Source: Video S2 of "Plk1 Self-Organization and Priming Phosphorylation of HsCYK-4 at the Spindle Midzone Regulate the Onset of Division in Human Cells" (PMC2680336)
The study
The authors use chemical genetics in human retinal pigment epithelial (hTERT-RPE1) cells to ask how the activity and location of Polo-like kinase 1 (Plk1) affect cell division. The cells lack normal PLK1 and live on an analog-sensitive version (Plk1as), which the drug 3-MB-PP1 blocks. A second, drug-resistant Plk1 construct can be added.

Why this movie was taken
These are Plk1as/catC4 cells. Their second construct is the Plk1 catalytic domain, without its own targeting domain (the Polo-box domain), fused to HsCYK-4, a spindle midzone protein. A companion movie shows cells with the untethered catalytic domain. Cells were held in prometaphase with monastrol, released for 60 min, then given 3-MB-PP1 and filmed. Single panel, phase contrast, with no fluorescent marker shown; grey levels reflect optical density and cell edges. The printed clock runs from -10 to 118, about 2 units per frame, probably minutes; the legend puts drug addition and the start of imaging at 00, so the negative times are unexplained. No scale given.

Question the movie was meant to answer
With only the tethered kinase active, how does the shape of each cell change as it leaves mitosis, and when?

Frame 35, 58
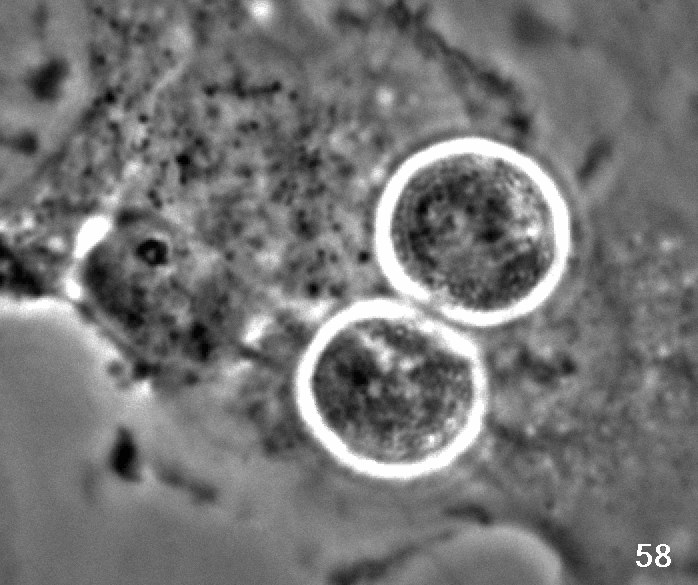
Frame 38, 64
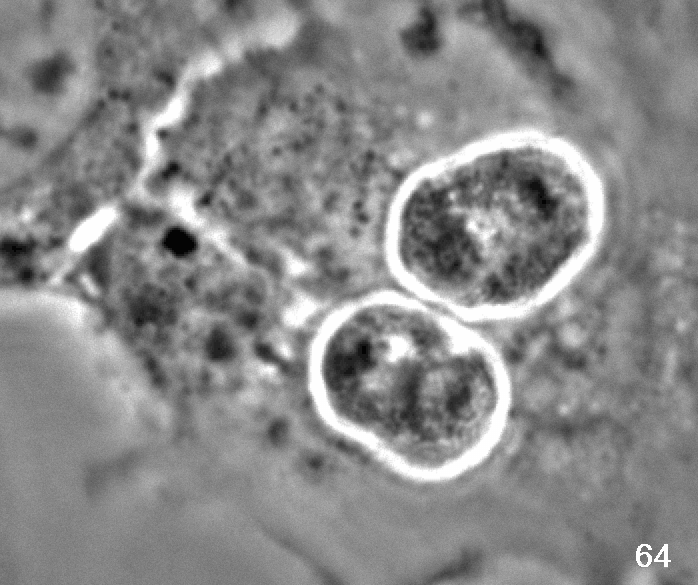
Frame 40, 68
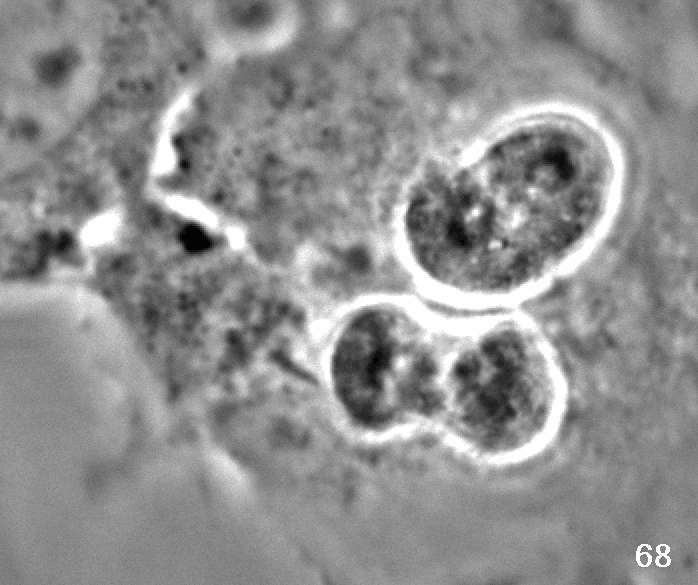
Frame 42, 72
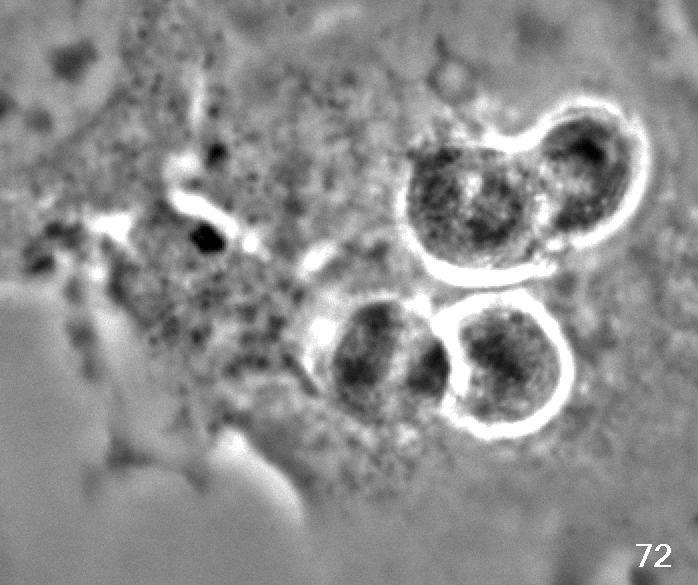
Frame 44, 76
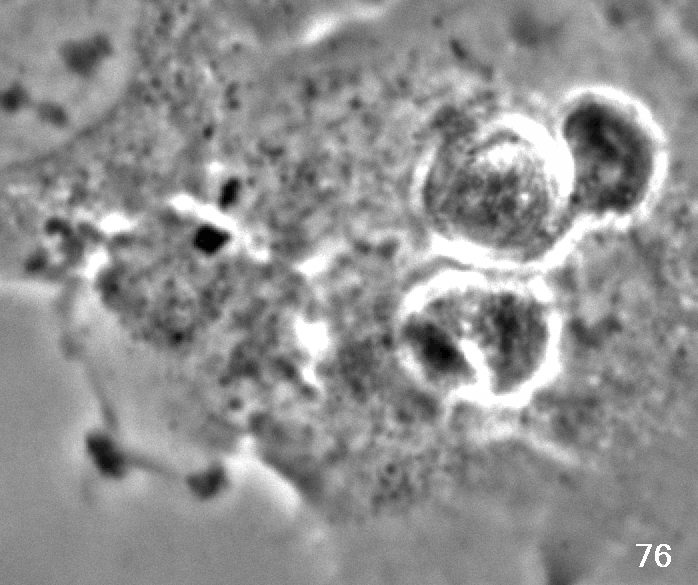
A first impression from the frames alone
A persistent dense tapered bar between the left cell's daughters looks like a midbody or intercellular bridge. Seen: a dark spot beside a bright gap at about 52-54 becomes a short, dark, pointed bar by 58-64. It stays at the edge of the angular daughter until about 102 and is not recognisable at 106, when bright gaps open there. The notes repeatedly call this bridge hidden. Established: a midbody often appears in phase contrast as a small dense cigar between sisters. Inference: if this is the bridge, CYK-4-tethered kinase supported ring closure and midbody formation in this cell, and the bridge lasted over an hour after the cleft closed at about 27. Its loss could mark severing or simply displacement. A retraction fibre or margin fold could look similar.

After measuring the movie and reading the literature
A lasting bridge between supposedly failed daughter cells
In one filmed cell whose only drug-resistant Plk1 was tied to the spindle middle, a dense rod typical of a late-division bridge stays where the two daughters pinched apart for about 50 minutes, but without a marker we cannot prove that the daughters stayed separate.

What could not be tested comes first: there is no midbody or membrane label, no second movie of this genotype, and one informative cell. Identity, bridge continuity and cause are therefore inferred.

The movie asks what a cell can do when the drug-resistant Plk1 is tied to the midzone protein CYK-4. The authors' answer is that it furrows and then the furrow regresses. One of the four cells here, the left one (F2 in Fig 7A), looks different.

It enters anaphase near clock 14 and is pinched by about 27. As the daughters flatten, a compact dark spot stays at the cleft. From clock about 50 to 60 it plugs a bright line that parts the sisters on both sides. It then becomes a stiff tapered bar lasting to about 102. When all dark lines in the field are linked without being told where to look, this is the longest track at both thresholds, 27 of 27 frames; the next lasts 20 or 13. Its rough size fits a midbody bridge. Against it, halo edges sometimes score as high in single frames. After clock 102 it fades among widening gaps, and severing cannot be read from this.

The lowest cell pinches, re-rounds as one body and shows no bar. Video S1, with untethered kinase, has no line lasting over 13 frames, but it is shorter and less sharp.

So the observation is confirmed and the interpretation partly supported. A midbody or compacted midzone is the best reading. That it remained a true bridge is less certain: the flat sister's edge is lost after about frame 37, and furrows can regress late once the midbody loses its anchorage (PMC11090133).

The source paper contains pieces of this. Fig 6C shows one fixed, drug-treated cell of this genotype with a compact pS170/RhoA focus between separated nuclei. The text says furrows ultimately regressed, yet in Fig S7 7 of 12 deeply furrowed cells are still cleaved when their traces end, and 5 of 12 regress. Averaging only cells still traced reproduces the steps in Fig 7B at 31, 34 and 40 minutes and the final 20%. Part of the plotted regression is thus cells leaving the count. This does not overturn frequent failure, since 59% binucleates and absent growth in drug are independent evidence.

Plk1's later role at the midbody, through CEP55, is already known. What is left as new is a live case of long persistence in one cell. Tubulin, MKLP1 and membrane labels, filmed past two hours, would decide it.

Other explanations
R1, midbody or midzone remnant inside a regressed, fused cell (about 0.2 by clock 60, about 0.35 by clock 102). For: reported regression and binucleates; membrane can regress in late cytokinesis with loss of midbody anchorage (PMC11090133). Against: bright cleft on both sides at frames 31-36. The gaps at frames 57-62 may border the neighbouring spread cell and do not settle it.
R2, retraction fibre or margin fold of the lowest cell (about 0.12). For: at frames 38-42 it points at that cell. Against: it arises at the left cell's own cleft and persists while the lowest cell divides, re-rounds and moves away.
R3, chromatin bridge or trapped debris (about 0.05). No lagging chromatin seen at frames 16-20, but phase contrast cannot exclude it.
R4, noise, drift, focus or duplicate frames (below 0.03): rejected by checks.
R5, severing at the end: not supported; the fading coincides with opening gaps and spreading neighbours.

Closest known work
Nearest: PMC2680336 (source; opened by keyword passages and figures). Same cell; reports rescued furrows, then regression; Fig 6C pictures a midbody-like focus in a fixed cell; Fig S7 contains persistently furrowed cells. Left as new: a live, roughly 50-minute persistence of a midbody-like bar in 1 cell, and the drop-out effect in Fig 7B.
PMC11090133 (opened by keyword): hepatocyte furrows regress late with loss of midbody anchorage; model for R1.
PMC6070485 (opened by keyword): excess Plk1 impairs CEP55/ESCRT loading and lengthens bridges in MEFs; related outcome, opposite manipulation.
PMC7113694 (review, opened by keyword): summarises Bastos & Barr 2010, Plk1 inhibition causing early CEP55 loading and abscission failure. PMC3003329, tried from memory for that paper, was unavailable.
PMC2680334 (opened by keyword): companion study on furrow initiation; returned passages do not treat bridge persistence.
PMC1853238 (opened by keyword): Plk1 inhibition at anaphase onset blocks cytokinesis; no tethered rescue in the passages read.
PMC5058720 (opened by keyword, little returned): integrin-FAK-PLK1-CEP55 control of abscission.

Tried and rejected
Noise, duplicate frames and drift (rejected). A first detector run returned no output. Automated length failed at frames 32-35 and was discarded there. The blob at frames 22-28 was not counted. Loss or severing after frame 57 could not be dated. The flat sister's nucleus and margin could not be identified, so I do not claim that each daughter is mononucleate. A similar bar was sought in the other three cells by eye and by linking. None was recognised by eye. The second-longest linked track, 20 frames at threshold 45, runs from about (573,332) to (605,294) at the right of the lowest cell; I did not identify it, and it breaks up to at most 13 frames at threshold 55.

